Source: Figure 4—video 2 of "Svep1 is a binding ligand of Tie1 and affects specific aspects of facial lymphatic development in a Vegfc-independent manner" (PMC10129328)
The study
The authors compare zebrafish embryos mutant for svep1 (a secreted extracellular matrix protein), tie1 or tie2 (endothelial receptors) or vegfc pathway genes, and examine lymphatic and blood vessels in the head and trunk.

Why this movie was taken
It is one of three overnight trunk movies used to follow parachordal lymphangioblasts (PLs), precursors of the trunk lymphatics that lie along the horizontal myoseptum at about 2 days post-fertilization (dpf). This one is a svep1 mutant; the companions show a sibling and a tie1 mutant. Living, anaesthetised embryo, agarose-mounted, confocal, single panel. Green: flt4:mCitrine, marking lymphatic and venous endothelium, including PLs. Red: flt1:tdTomato, mainly arterial endothelium, including arterial intersegmental vessels. Some vessels carry both colours. Filmed from 2.5 to 3.5 dpf; no clock or scale bar is visible in the frames supplied, and the frame interval is not given. Many frames in the file are repeats.

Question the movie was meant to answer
In a svep1 mutant, what do the PLs do over this day: do they move, in which directions relative to the arteries, and what becomes of them?

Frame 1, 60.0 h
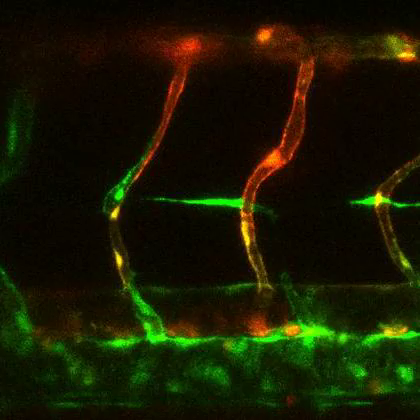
The trunk lymphatics are built from venous endothelium. Normally, Vegfc signalling through Flt4 drives secondary sprouts out of the posterior cardinal vein from about 1.5 dpf. Some join intersegmental vessels and turn them venous; others reach the horizontal myoseptum as PLs. From about 2.5 dpf, wild-type PLs leave the myoseptum dorsally and ventrally, using arterial intersegmental vessels as tracks, and form the intersegmental lymphatics and thoracic duct. This movie asks whether PLs that reached the myoseptum without Svep1 can still take that next step.

Some PLs have arrived, so sprouting and the first migration did not fail completely here. One flt4-bright PL lies along the myoseptum at the middle intersegmental vessel, stretching a long, tapering process toward the neighbouring vessel and a fainter one the other way. Another straddles the next vessel. Neither visibly extends along its vessel yet.

The middle vessel is flt1-rich and meets the dorsal aorta, so it is arterial and a potential track. The neighbour without an obvious PL has a flt4-bright base joined to the cardinal vein but keeps flt1 dorsally, suggesting an artery recently remodelled into a vein. No thoracic duct is evident between aorta and vein, although the strongly flt4-positive dorsal wall of the vein could obscure early cells.

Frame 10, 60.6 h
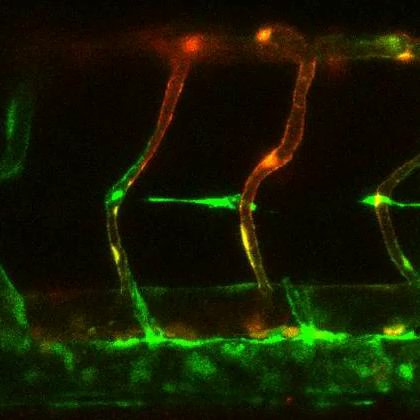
The PL at the middle artery is remodelling its protrusions rather than setting off along the vessel. Its faint process on the far side of the artery persists at first, then is replaced by a short, bright flt4-positive knob against the vessel. On the near side, the cell's blunt end becomes ragged with small projections, while its long leading process keeps roughly the same reach toward the neighbouring vessel. This fits a motile cell testing its surroundings through actin-driven extension and retraction, probably with Flt4 signalling still active. The PL at the next vessel also shortens one process slightly. Neither cell sends a clear branch dorsally or ventrally, but half an hour is too short to call that a failure of arterial guidance.

A flt4-positive projection from the cardinal vein, beside the middle artery, now shows clearer walls across the aorta. It may be a venous sprout or the base of a vein on the other side of the trunk; a focus shift could explain its sharper outline, so growth is unproven.

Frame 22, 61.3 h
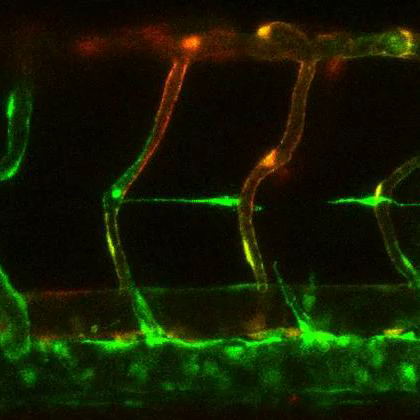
The PLs are still elongating along the horizontal myoseptum rather than turning onto the intersegmental vessels. The PL at the middle artery pushes its leading process steadily toward the neighbouring vessel, until the now thread-thin tip reaches, or nearly reaches, the flt4-bright cell at that vessel's bend. Its cell body stays at the artery, and the knob on the far side becomes a short filament, so this is process extension with little body movement. The next PL sends a new process back toward the middle artery. Motor axons and Cxcl12 are known to guide PLs along this track, and those cues may still operate without Svep1. Contact would not show that the cells have joined.

The cardinal vein's flt4-positive projection now tapers to a fine tip beyond the aortic roof, near the middle artery's base. That favours a late venous sprout, though a focus change remains possible because other vessels also sharpen.

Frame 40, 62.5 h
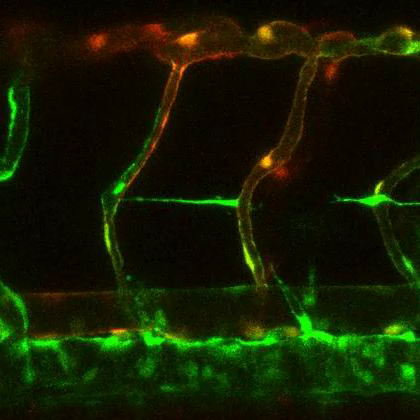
The flt4-positive venous link at the base of the neighbouring intersegmental vessel breaks down. It narrows gradually until 62.1 h, then within about 0.4 h becomes beaded and breaks into scattered puncta over the aorta, while the vessel's flt1-positive walls above stay intact. A small focus shift may add to the fading, but would not turn a continuous wall into fragments. The connecting endothelial cell is probably dying; pruning by orderly retraction usually leaves less debris. My earlier reading of a recently remodelled vein is now doubtful: this link may not have become a stable venous outlet, and the vessel may have kept or regained its aortic connection. One event cannot be attributed to loss of Svep1.

The PL at the middle artery keeps its long process along the myoseptum but withdraws its short far-side filament. The next PL only reshapes its tip. Neither turns onto an artery, and the other venous sprout does not advance.

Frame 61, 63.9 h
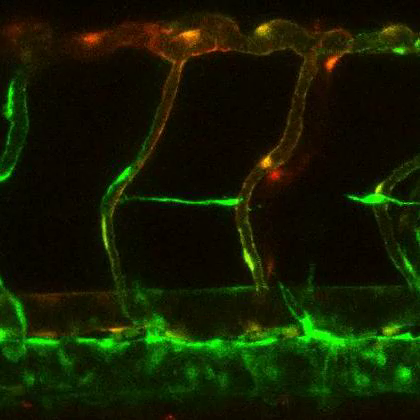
The neighbouring intersegmental vessel has, or is re-establishing, a venous outlet. As the flt4-positive debris clears, faint paired walls become continuous across the aorta, and by about 63.6 h they reach the dorsal wall of the cardinal vein. This corrects my last note: one cell or overlying fragment probably broke down while a thinner-walled tube persisted or was rebuilt. A focus shift may help reveal it, and flow cannot be judged.

The flt4-bright cell at that vessel's bend climbs dorsally by roughly a cell length, mostly by 62.8 h, then changes from a compact body to a long one along the dorsal wall. In other zebrafish embryos, endothelial cells in venous intersegmental vessels migrate against the flow and displace arterial cells (PMC6294260), so this direction suits a vein. A PL creeping along the surface is not excluded, and no second daughter cell supports division.

The PL at the middle artery holds its long process, and the next PL shortens and thickens its process without moving its body. Neither turns onto an artery, so protrusion still is not producing net migration.

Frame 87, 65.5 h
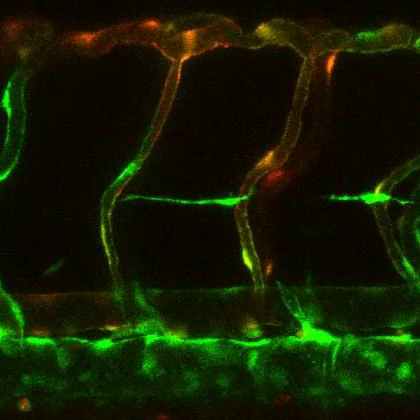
The PL at the next intersegmental vessel is again extending along the horizontal myoseptum, while neither PL has turned onto an artery. Over about 1.5 h this cell gradually lengthens its process toward the middle artery, and its opposite process thins and becomes beaded. Its body stays at its own vessel, so this looks like a shift in protrusive activity from one end to the other, without net migration. The middle-artery PL keeps its long process and puts only a short extension across the vessel. Cell motility therefore seems intact; what is missing so far is productive movement along arteries.

Beside the neighbouring vessel's base, a flt4-positive projection from the cardinal vein becomes distinct, perhaps another late sprout or part of a connecting vein. The vessel's walls across the aorta are fainter again, making my venous-outlet reading less secure; focus could contribute to both changes.

A faint, isolated spindle-shaped cell shifts between frames near the aorta. Its mobility and detachment suggest a wandering macrophage more than a PL.

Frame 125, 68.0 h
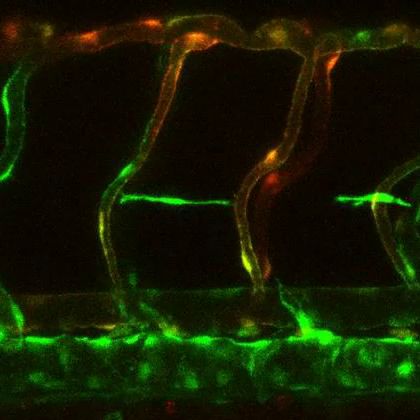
The PL at the middle artery is now truly migrating, but along the horizontal myoseptum and away from its artery. It first loses its extension across the vessel. From about 66.7 h its thick cell body slides into the long leading process, fastest after 67.6 h, and ends nearly midway to the neighbouring vessel. The tip there thickens while the rear thins to a thread still reaching the artery. This is probably nuclear and cytoplasmic translocation behind an anchored front, with the rear still attached. My earlier "no net migration" therefore no longer holds: without Svep1 this PL can move its body, but it has not used an artery as a track.

The next PL splays and reshapes its tips, its body remaining at its vessel.

The flt4-positive projection beside the neighbouring vessel's base breaks into separate pieces, suggesting regression rather than an advancing sprout, although a focus shift could contribute. The venous sprout near the middle artery persists without advancing.

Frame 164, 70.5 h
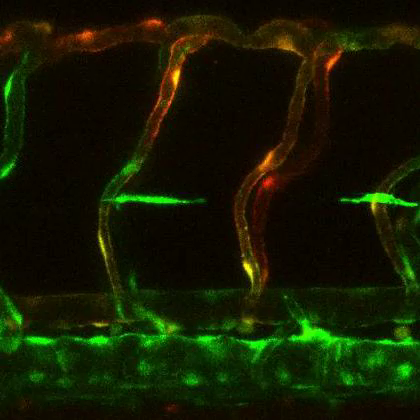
The middle-artery PL has let go of its artery and moved its body about two-thirds of the way along the myoseptum toward the neighbouring vessel. Its thread-like rear is clear of the artery by 68.3 h and shortens further by 68.8 h. It then re-extends a little before drawing back by 70.5 h, without reaching the artery again. The cell becomes shorter and thicker, with its leading tip now overlying the neighbouring vessel. Release and contraction of the rear probably completed the forward step. The neighbouring vessel carries flt1 dorsally and a clearer flt4-positive wall at its base, which supports venous connection without settling it. The PL has therefore left its arterial track, and has not yet turned dorsally or ventrally.

The next PL lengthens and shortens its processes but stays at its vessel. The venous sprout near the middle artery has thinned and shortened, suggesting retraction, although focus may contribute.

Near the top of the neighbouring vessel, a cell-body-like flt1- and flt4-positive swelling appears lower along the wall from about 69.9 h, possibly an endothelial cell moving ventrally from the dorsal vessel.

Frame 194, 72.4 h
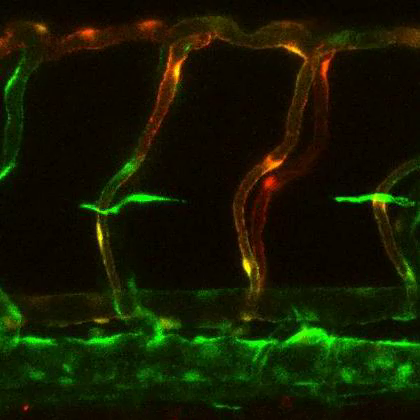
The displaced PL is now crossing the neighbouring intersegmental vessel and continuing along the horizontal myoseptum. From 70.8 h its front drops a short, ragged ventral projection beside the vessel, the nearest thing yet to a turn. This lobe never lengthens down the wall. Fine filaments cross the vessel instead, and between 71.7 and 72.4 h one becomes a bright process reaching clear of its far side. The trailing tip draws in meanwhile and the body edges forward, probably because the new front has gained adhesion and pulls the cell along. The PL has sampled a ventral path without committing to it, so its motility persists without productive vessel-guided migration.

The next PL only adjusts its tips and stays put.

Near the middle artery, the venous sprout shortens and broadens into the cardinal vein's roof, mostly after 71.4 h, favouring retraction. The flt4-positive projection beside the neighbouring vessel's base instead becomes continuous with the vein by 72.4 h, so my regression reading is doubtful; focus may contribute.

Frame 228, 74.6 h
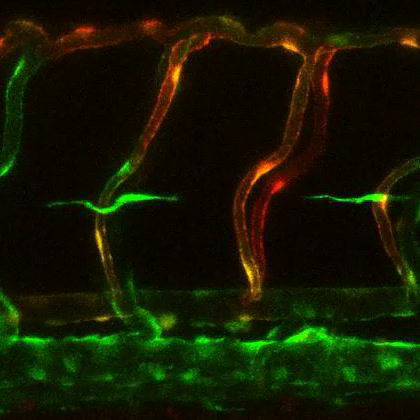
Both PLs are now directing their protrusions the same way along the horizontal myoseptum, and neither has turned onto an intersegmental vessel. The displaced PL thrusts its front beyond the neighbouring vessel, more than doubling its reach there by 73.2 h, partly withdraws it by 74.1 h and extends it again by 74.6 h. Its body edges forward mainly before 73.2 h while its trailing tip holds, so protrusion again runs ahead of translocation. The remnant of its ventral lobe smooths away by about 74.3 h, which suggests that this sampling was abandoned.

The PL at the next vessel lengthens a tapering process toward the middle artery, clearest after 73.1 h, while its opposite process fades to a thin thread. It may have repolarized, but its body remains at its vessel.

At the neighbouring vessel's base, a second, fainter flt4-positive wall begins to cross the gap toward the cardinal vein opposite the bright strand, outlining a funnel-like venous outlet; focus may contribute.

Just beneath the aortic floor, a cell positive for both reporters rounds up and separates from that strand. It may be a blood progenitor: such cells emerge from the aortic floor at about 48–72 h, and some lodge below it (PMC11136496). A macrophage is also possible.

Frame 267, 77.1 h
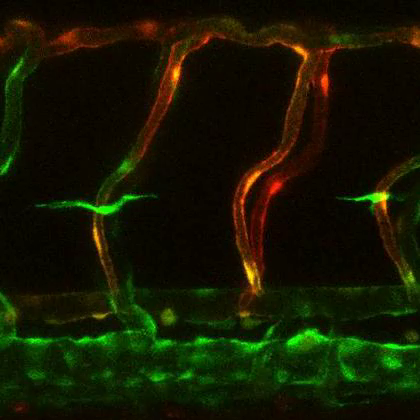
The displaced PL is making a second step of body migration along the horizontal myoseptum, again following an earlier protrusion. From about 75.4 h its thick body gradually slides out of the trailing half and onto the neighbouring intersegmental vessel. The rear thins and draws in while the front, after a brief retreat, ends a little further out. Extending, anchoring and then pulling the body forward is probably its normal motility cycle. The cell now sits on a vessel, yet sends no branch dorsally or ventrally, so contact alone is not redirecting it.

The next PL holds its long process until about 76.2 h, then withdraws roughly half of it by 77.1 h, leaving a thick, spiky body at its vessel with a small ventral lobe, present from about 76 h. My suggestion that it had repolarized for migration now looks premature.

Both walls of the flt4-positive funnel now span the gap between the cardinal vein and the neighbouring vessel's base, so a venous outlet is likely, although flow is unseen. In the middle artery, an endothelial cell positive for flt1 and flt4 slides ventrally around the bend. A faint flt4-positive streak between aorta and vein fluctuates and shows no tube walls or link to a PL.

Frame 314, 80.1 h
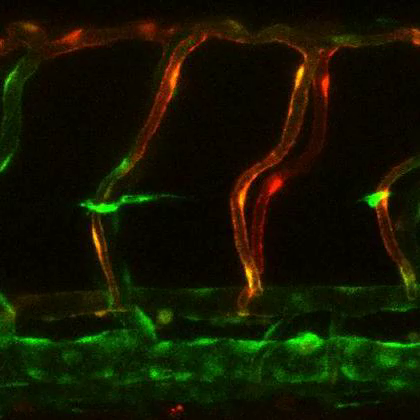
The displaced PL is reversing its protrusive polarity on the neighbouring intersegmental vessel rather than completing another forward step. Its front retracts quickly by 77.6 h and then more slowly. After about 78.6 h its former rear extends well back toward the middle artery. The body stays on the vessel, so this is not yet return migration. The front probably lost adhesion or guidance, while actin assembly shifted to the opposite end.

The next PL enlarges its stubby ventral lobe until about 77.9 h, briefly re-extends along the myoseptum near 78.2 h, then contracts to a compact body. Neither cell advances along a vessel, and no thoracic duct tube appears.

By contrast, endothelial cells positive for flt1 and flt4 move ventrally within the middle artery. The one at the bend finishes its slide by about 78.2 h and stops, while another descends from the dorsal junction from about 78.6 h and settles by 79.8 h. In an artery carrying blood dorsally this would be upstream movement. However, earlier work in zebrafish intersegmental vessels found migration against flow in veins and none in arteries (PMC6294260), so the cause is open; flow is not visible here.

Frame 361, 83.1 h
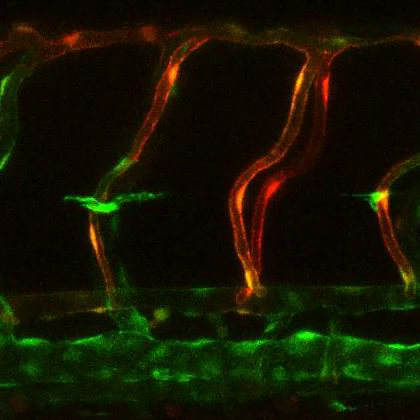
The displaced PL is still switching polarity rather than committing to the reversal I described last time. Its process toward the middle artery first extends further, peaking at about 81.5 h, then loses much of its length by 82.1 h and shortens a little more. By 83.1 h the opposite end has re-extended a bright filament beyond the neighbouring vessel. The body stays on that vessel throughout, so the two ends are probably competing for actin assembly and adhesion, with neither winning enough traction to pull the cell. The next PL stays compact, adding only a thin filament toward the middle artery. Neither cell turns along a vessel.

At the neighbouring vessel's base, the funnel from the cardinal vein persists, with both walls still reaching the vessel, and the flt4-positive strand that forms its brighter side broadens after about 82 h. A connection this lasting supports the venous-outlet reading, though flow is unseen. Faint flt4-positive patches between aorta and vein shift without forming a thoracic duct tube.

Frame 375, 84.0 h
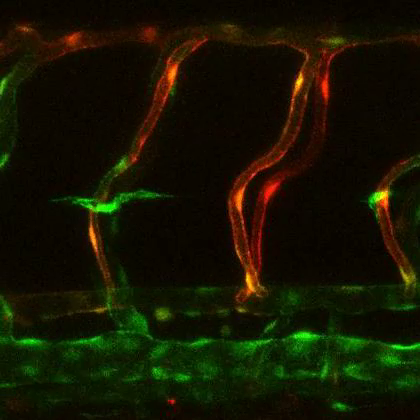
The displaced PL is extending both ends along the horizontal myoseptum at once, without moving its body. Its front beyond the neighbouring vessel lengthens quickly until about 83.7 h, then partly retracts by 84.0 h, while the end facing the middle artery gains a little length and thins to a point. My competition idea therefore needs softening: one end can grow without the other shrinking, although neither pulls the cell forward. The next PL withdraws its thin filament by 83.4 h and stays compact at its vessel.

By 3.5 dpf, the followed PLs have survived and remained motile, but neither has migrated dorsally or ventrally along an artery, and no thoracic duct tube is visible. In the sibling filmed over the same day, PLs climb arteries dorsally, so the turn is missing here rather than merely not yet due. Motility machinery probably works; guidance or adhesion needed for the turn may be missing. Other work shows Svep1 binding Tie1 and promoting lymphatic endothelial migration through it (PMC10281526), so weakened Tie1 signalling is plausible.

The flt4-positive funnel stays joined to the cardinal vein.

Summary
Trunk lymphatics come from venous endothelium: Vegfc–Flt4 signalling drives sprouts from the cardinal vein, and some become PLs at the horizontal myoseptum. In wild type, these then migrate dorsally and ventrally along arterial intersegmental vessels. In this svep1 mutant, two PLs are already at the myoseptum at 60.0 h, so that first migration did not fail completely.

The middle-artery PL extends along the myoseptum by 62.5 h, moves its body away from the artery between about 66.7 and 70.5 h, and advances onto the neighbouring vessel by 77.1 h. Its two ends then extend and retract until 84.0 h without lasting body movement. The other PL remodels its processes but stays at its vessel, ending compact. Small ventral lobes, on one cell from about 70.7 h and on the other from about 76 h, never lengthen along a vessel.

A late venous sprout retracts. The neighbouring vessel's flt4-positive base breaks up around 62.5 h, and a two-walled funnel from the vein to the vessel becomes visible between about 72.4 and 76 h and persists. No thoracic duct tube becomes visible.

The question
The followed PLs move, but not dorsally or ventrally along arteries. One travels along the myoseptum away from its artery (60.0, 62.5 and 70.5 h) and stops on a vessel that is probably venous (77.1 and 84.0 h); the other never leaves its vessel. Both persist at the myoseptum, and neither visibly divides, dies or forms a lymphatic vessel.

The companions sharpen this. In the sibling, one PL already has a dorsal branch along its artery by about 62 h. Another climbs from about 66 h, and flt4-positive cells reach the dorsal vessel by about 75 h and spread along it. In the tie1 mutant, PLs stay in line at the myoseptum, joined by thin processes. Productive turning therefore seems impaired rather than motility itself, and the tie1 mutant looks similar. With one embryo each, a limited imaged depth and no later fate, the movies cannot say how often this happens or why.

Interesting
1. The migrating PL extends first, then pulls its body forward, and leaves an artery for a probably venous vessel. It may fail to recognise or hold arterial cues. I am confident of the movement, not the cause. Restoring Svep1 in mosaics, with markers for PL actin and arterial Cxcl12, would test this.

2. The neighbouring vessel's flt4-positive base fragments around 62.5 h, and a funnel-shaped connection is clear by about 76 h. Its venous outlet may be rebuilt, or a second vein may replace it. Beside it, a cell positive for both reporters rounds up under the aortic floor by 74.6 h and stays there; it may be a blood progenitor or a macrophage. I am moderately sure of the connection and unsure of the cell. Full z-stacks with labelled blood cells, a cell-death reporter and a blood-progenitor marker would separate these.

3. Endothelial cells move in opposite directions in the two vessels. In the middle artery they slide ventrally, one low on the vessel by 62.5 h, one at the bend between about 74 and 78 h, and one from the dorsal junction after 78.6 h. In the neighbouring vessel, flt4-positive cells climb dorsally early on. Movement against flow would explain both, and the second fits a vein. Yet earlier work found such migration in venous but not arterial intersegmental vessels (PMC6294260), and a swelling later moves ventrally in the neighbour. I am fairly sure of the displacements. Nuclear tracking with flow stopped would test the cause.

